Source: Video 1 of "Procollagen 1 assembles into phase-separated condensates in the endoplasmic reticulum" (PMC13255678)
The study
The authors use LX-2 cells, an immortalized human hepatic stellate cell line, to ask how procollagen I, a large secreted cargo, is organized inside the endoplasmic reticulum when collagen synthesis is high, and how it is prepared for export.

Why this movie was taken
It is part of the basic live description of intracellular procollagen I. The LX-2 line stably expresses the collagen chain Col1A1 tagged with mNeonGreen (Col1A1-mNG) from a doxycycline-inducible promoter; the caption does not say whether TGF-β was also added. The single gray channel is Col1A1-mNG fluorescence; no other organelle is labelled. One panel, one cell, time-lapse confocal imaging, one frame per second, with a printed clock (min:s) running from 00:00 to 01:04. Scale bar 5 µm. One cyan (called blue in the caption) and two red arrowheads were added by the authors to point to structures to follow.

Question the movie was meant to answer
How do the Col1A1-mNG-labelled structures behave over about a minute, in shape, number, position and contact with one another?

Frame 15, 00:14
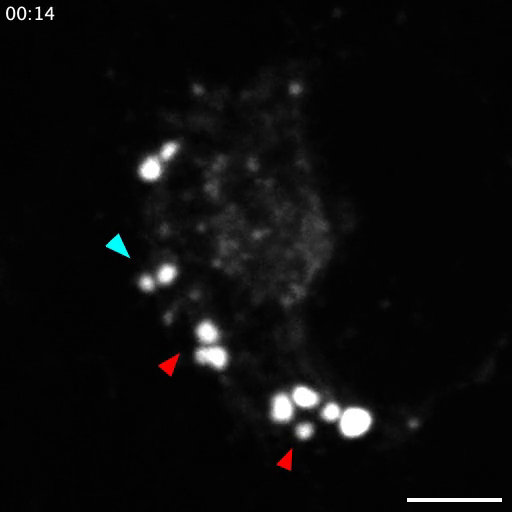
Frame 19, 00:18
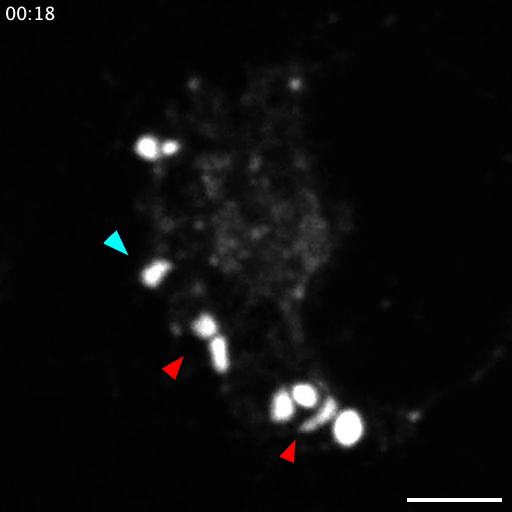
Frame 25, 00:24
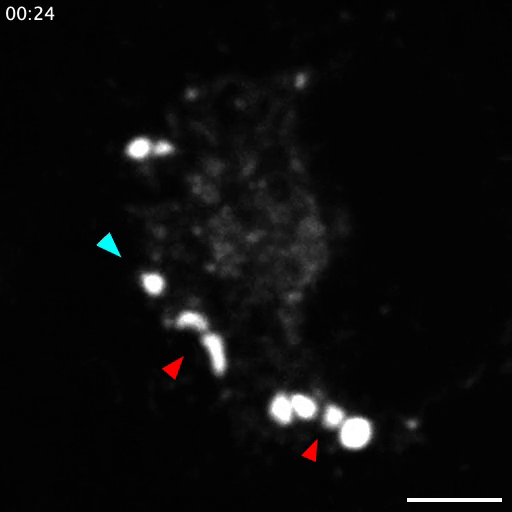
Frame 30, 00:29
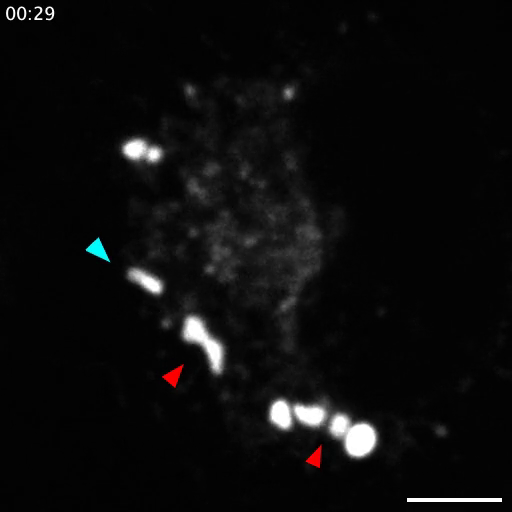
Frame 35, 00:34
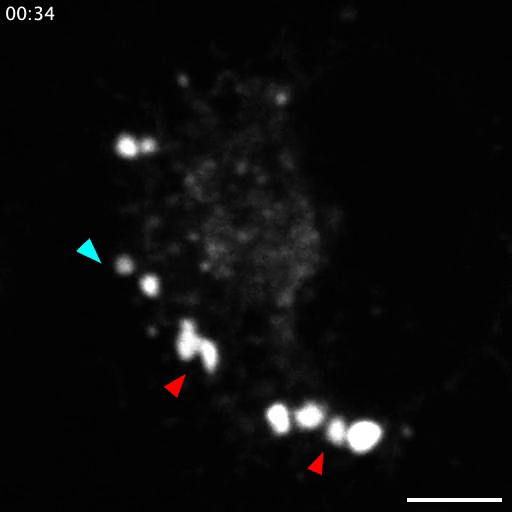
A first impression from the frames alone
A joined-looking deposit separates with its original brightness inequality. Seen: a dim outer and a bright inner body form one evenly bright rod at 00:15-00:16 and a nearly round body at 00:23-00:24. This stretches to a rod about 2 µm long at 00:29, and is two bodies by 00:30-00:31, again dim outside and bright inside. Inference: this is either fission of a stretched body or a pair that met, or overlapped in depth, without mixing. The preserved inequality favours incomplete mixing. If the contact was real, procollagen can share an outline for about 15 s and keep separate contents, which would suit neighbouring compartments with their own membranes or a gel-like interior. Separation within about a second also implies an external pull, since surface tension would resist it.

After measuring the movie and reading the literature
Two collagen droplets merge, then part unequal
Two glowing collagen droplets in one living liver cell shared an outline for about 15 seconds and then parted with nearly the same 1-to-2 split of light as before, but this happened so exactly in only 1 of 3 such contacts and the movie cannot tell true merging from touching or overlap.

What the first reader saw is there. At the cyan arrowhead a dim and a bright procollagen body become an evenly bright rod at 00:15, a compact body at 00:23-00:24, a rod about 2 µm long at 00:29, and two bodies at 00:30. Fits that allow for saturation give about 108 and 220 units before and about 112 and 215 after, with a steady total.

What it means cannot be decided here. No test available in these data separates mixing from no mixing. I tried one, fitting merged frames with two unchanged, overlapping bodies. It fits 00:17-00:24, but a control run showed that it also accepts simulated, fully merged droplets, and a lasting merger in the same cell. It therefore supports neither side. The same model does badly on the thin rods at 00:15-00:16 and 00:29, and on the upper-flank pair in contact, which speaks for real deformation or exchange.

The count is also against a rule. In one cell I measured three episodes of contact and separation. The split was restored within about 10% in one. The upper-flank pair stayed unequal in the same direction, but its ratio moved from 0.30-0.37 to 0.46-0.59. The cyan pair's second contact, about 00:54-00:57, ended near-equal, mostly below saturation and well apart; movement of material or a change in depth could do this.

Identity is uncertain even in the restored case. From 00:17 to 00:22 the heavier end is on the outer side, where the dim body had been, and the dim end later lies south and then northwest. "Outer dim" afterwards need not be the same body. A small, well-mixed droplet also looks dim in one focal channel, so inequality alone is not incomplete mixing. The external pull is an inference that only follows if the bodies had joined.

I now put real joining and division first (about 45%), contact without mixing second (35%), a transient neck third (15%). For the second: the restored split, and a bleached condensate in Video 2 that stays distinct beside bright neighbours for over two minutes, though whole-condensate recovery (half-time 73.5 s) does not measure mixing within a droplet.

The authors mark this very event as fusion followed by fission and print its second half in Fig. 1 M. I found no brightness accounting in the passages read. Separate ER inclusions are known for Z-alpha1-antitrypsin. What remains is a modest caution about one example; photoconverting one partner, with depth series and an ER membrane marker, would decide it.

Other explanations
1) Contact or overlap without mixing, bodies sliding over each other (the first reader's favoured cause): about 35%. For: restored 1:2 split, side reversal in 2 of 3 episodes, a bleached droplet in Video 2 staying distinct beside bright neighbours for 2.5 min. Against: f16-17 and f30 rods; frozen model fails on the upper pair; 1 of 3 episodes loses the inequality, 1 of 3 changes it. The frozen fit counts neither way here.
2) Transient neck or shared ER lumen, contents moving and partly returning: about 15%. For: equal lobes, side reversal, later redistribution. Against: no neck resolved.
3) Depth or display artefact as the whole cause of the inequality: about 5%. For: a small mixed droplet looks dimmer without any difference in concentration; the upper pair's large body fell from about 400 to 230 over the movie, so depth or bleaching does change brightness and could explain the late equalization. Against: ratio steady at f10-15 and f31-40.
External pull: not shown. It would be needed only if the bodies had joined; motors and microtubules were not tested.

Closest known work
Nearest: PMC13255678 (source, opened), same event read as fusion then fission. What is left as new is only the brightness accounting: a restored 1:2 split in 1 of 3 episodes and a reversed heavy side while merged.
PMC5102109 (opened, passages): Z-alpha1-antitrypsin ER inclusions are physically disconnected, the polymer matrix barely moves, small ER proteins exchange by vesicles. Same: neighbouring ER bodies keep cargo apart. Differs: mutant cargo, no meet-and-part event in the passages read.
PMC8993113 (opened, passages): the same cargo turns solid in ER inclusions. Same: possible gel interior. Differs: no contact event in the passages read.
PMC8486381 (opened, passages): Akita proinsulin condensates in the ER (T1/2 about 13 s); EGFP-hCOL1A1 puncta recover about 60% against about 90% for the diffuse pool, in siFAM134B cells. Differs: no pair analysis.
PMC8514506 (opened, passages): in vitro droplets fuse in 0.03-1.8 s at R = 3 µm. Differs: not in cells.
PMC12599291 (opened, passages): different ER cargoes demix; here one cargo.
PMC9359993 (abstract in search only): kiss-and-run endosomes.

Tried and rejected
Frozen-pair overlap fit as evidence for no mixing: withdrawn. It accepts simulated coalesced droplets and a real lasting merger about as well as the cyan pair, and it fails on the upper pair and, at f57-64, on the second cyan contact (18.1-26.2 versus 15.0-22.3 before). Size of the compact body: the peak (about 510-520) and width (about 0.76 µm) at f24-25 are extrapolated from a saturated core, so not used. Following partners by brightness: fails because the heavy side reverses. Transfer to the bleached body in Video 2: peak tracking jumped between droplets, so no numbers taken. Cuts or repeats: none. Restored inequality as proof of no mixing: rejected, because volume, depth and concentration are confused in one channel.

